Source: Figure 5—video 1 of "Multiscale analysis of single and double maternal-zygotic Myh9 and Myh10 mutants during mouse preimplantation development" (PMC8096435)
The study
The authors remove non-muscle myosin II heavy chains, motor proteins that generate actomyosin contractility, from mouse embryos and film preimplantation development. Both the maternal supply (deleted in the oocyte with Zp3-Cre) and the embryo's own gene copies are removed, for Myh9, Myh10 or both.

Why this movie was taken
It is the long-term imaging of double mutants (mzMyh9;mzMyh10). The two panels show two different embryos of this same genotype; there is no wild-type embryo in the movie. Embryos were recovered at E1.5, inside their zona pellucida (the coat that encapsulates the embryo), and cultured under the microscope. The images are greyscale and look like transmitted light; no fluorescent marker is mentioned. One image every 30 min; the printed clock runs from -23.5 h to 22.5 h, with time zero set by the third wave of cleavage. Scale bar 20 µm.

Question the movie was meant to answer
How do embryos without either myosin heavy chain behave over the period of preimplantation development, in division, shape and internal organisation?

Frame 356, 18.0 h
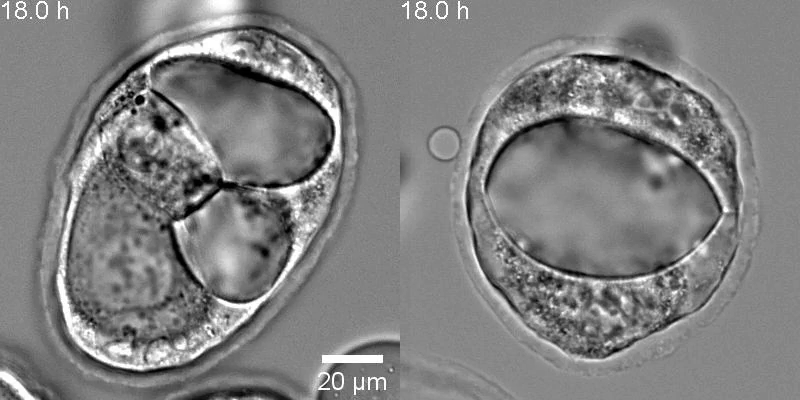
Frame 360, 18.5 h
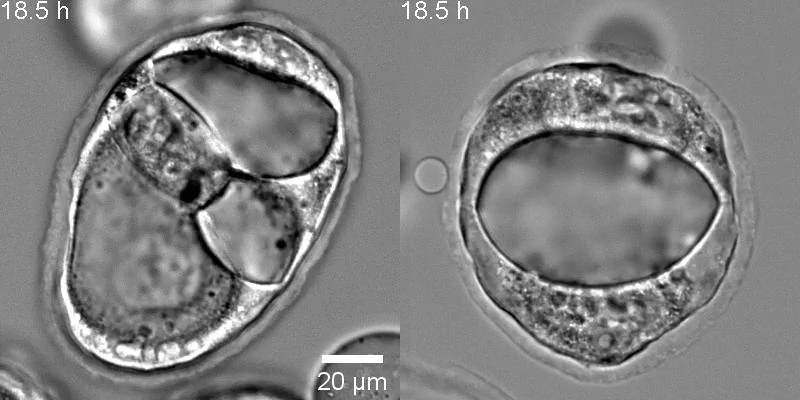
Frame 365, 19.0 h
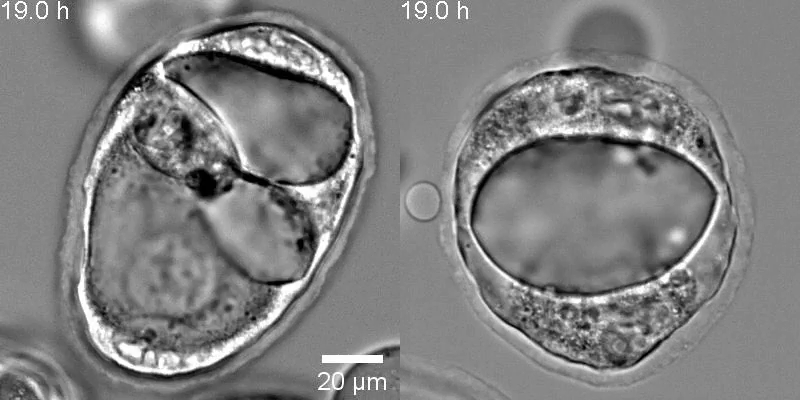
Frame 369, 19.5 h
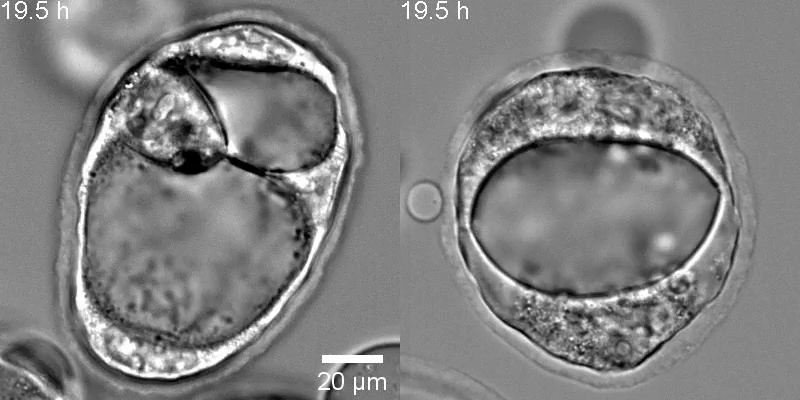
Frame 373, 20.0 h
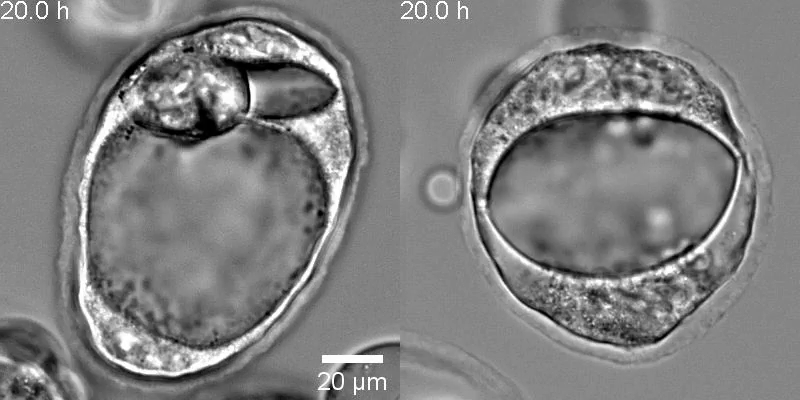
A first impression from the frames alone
The largest single lumen loses: dominance switches after the other two join. From 17 to 18.5 h the upper lumen is the largest in this plane (about 63 µm long). The two lower cavities lose their partition by 19.5 h. In the next half hour the upper lumen falls from about 56 x 34 to 29 x 18 µm, then opens into the main cavity by 21.0 h, while the embryo outline hardly changes. The order (join, then collapse of the former leader) is seen. In other work, pressure differences drain small lumens into larger ones. The inference is that joining made a bigger, lower-pressure sink, so a partition rupture rather than initial size chose the winner, and that this can run without MYH9 and MYH10. Tilt and focus shifts exaggerate some of the change.

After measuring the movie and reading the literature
Three embryo cavities become one; leader unclear
In one mouse embryo lacking two motor proteins, three fluid cavities become one, but the cavity that disappears was tied with or smaller than a neighbour just before the other two joined, so the supposed upset of the leader is not shown.

The tests this claim needs cannot be run on this movie: 3D volumes, finer timing, pressure or tracer, and a multi-cavity control. The evidence is one embryo in one plane, and the available size test came out against the claim.

A blastocyst normally ends with one fluid cavity. This embryo, lacking MYH9 and MYH10, reaches that end through three large cavities around a single inner cell. The first reader saw the upper one as the largest, the lower two joining, and the upper one then collapsing.

The end of that sequence is visible. By 19.5 h the lower cavities share one outline, and by 20.0 h the upper profile has fallen from 1262 to 402 um2. The premise is weak. Upper and lower-left are tied up to 16.0 h; upper leads clearly at 17.0 h (1566 v 1343). Lower-left then expands and goes out of focus. Traced to its outer edge it leads clearly from 18.5 h, and is 2409 v 1602 at 19.0 h. A tight outline keeps upper ahead at 18.5 h (1612 v 1477) but ties them at 19.0 h (1691 v 1602). On neither outline was upper clearly the largest at the last image before the join.

So the support for "rupture rather than size chose the winner" goes: after the join the smaller cavity loses to a larger one, as the usual rule predicts. Fluid flow, pressure and wall rupture are untested, and so is any role of myosin.

The plane also moved. In-plane rotation is small, but tilt is untested. The embryo profile dips 5% across the join and recovers, which fits tilt and does not exclude a leak. At 21.0 h the view changes abruptly, so the last opening is not resolved.

The exact sequence appears in 0 of 4 other movies. Two of them show rival cavities: the initial leader lost in an mzMyh9 embryo with no join in view, and the smaller lost in an embryo of fused cells. Both are single planes. In the mzMyh9 embryo an earlier cavity also vanished from view.

The paper shows this embryo's start and endpoint (Fig 5A; Fig 6A) and plots whole-embryo growth, not cavities. Coalescence of pockets in mouse embryos is known, and theory includes reversed coarsening. What remains is one clear example of a known kind. Tracing each cavity in the three recorded planes, in data the authors say are available, would be the cheapest test.

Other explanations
1. First reader's: the join made a lower-pressure sink that drained the former leader (about 8%). FOR: the fall 1262 -> 402 follows the join; upper also goes 1602 -> 1262 across it. AGAINST: lower-left equal or larger at 19.0 h; join and first clear fall lie in one 30-min interval; pressure and walls not measured.
2. Mainly tilt or focal shift (about 20%). FOR: inner cell moves from left to top; lower-left out of focus; embryo profile 7906 -> 7485 -> 7896; abrupt view change at 21.0 h; joined profile gains 1118 while upper loses 860 (areas need not balance). AGAINST: in-plane rotation -1 to 5 degrees from 18.0 to 20.5 h; upper's walls stay sharp as it narrows. Weakness: correlations are only 0.56-0.70, the positive control was an ideal rotated copy, and out-of-plane tilt is untested.
3. Leak to outside (about 5%). FOR: the 421 um2 dip in embryo profile from 19.0 to 19.5 h. AGAINST: profile does not fall from 19.5 to 20.5 h, when upper shrinks most. Not excluded.
4. Tracing noise or repeated frames (about 2%): the 16.0 h lead and the 18.0 h reversal are within or near tracing error, but the loss of upper far exceeds it, and each time step is a real new image.

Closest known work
Nearest opened: PMC8445475 (keyword passages), hydro-osmotic coarsening theory. Same: many cavities become one, flow normally from small to large, coalescence, and "reversed coarsening" in which unequal pumping makes the larger lumen lose. Differs: theory and simulation, no myosin mutant.
PMC6912163 (opened, keyword passages): multiple fluid pockets coalesce over 2-3 h in mouse embryos. Differs: many cells and microlumens; no change of leader in the passages read.
PMC12238380 (opened, keyword passages): organoid lumens fuse to one; blebbistatin prevented fusion in epiblasts, in contrast to MDCK cysts. Differs: cultured epithelia.
PMC8096435 (source, opened): the same embryo's start and endpoint.
PMC10656516 (not opened, abstract only): hydraulic microlumens in vesicles.
Dumortier et al. 2019: cited by the source, not found in the search, not read.
Left as new: one filmed example of three very large cavities resolving to one in a double mutant embryo.

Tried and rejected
Length as a proxy for size: by 18.0 h lower-left equals upper (65 v 65 um; 76 v 69 at 19.0 h, outer outline), so length does not fix rank. Tight outline tried to rescue the claim: upper leads to 18.5 h, tie at 19.0 h. In-plane rotation: small, but the test is weak. mzMyh9 ellipses (approximate, some offset), upper v lower: 1975 v 897 at 24.0 h, 1430 v 1089 at 24.5, 897 v 1298 at 25.0, 936 v 1571 at 25.5, 274 v 1611 at 26.0, 0 v 2250 at 26.5. The fall is not smooth, the upper space may be a pocket beside a loosely attached cell, and an earlier cavity there (19.5-20.0 h) is gone at 21.0 h, so a cavity can vanish from view without a winner. Volumes were not computed because depth is unknown.

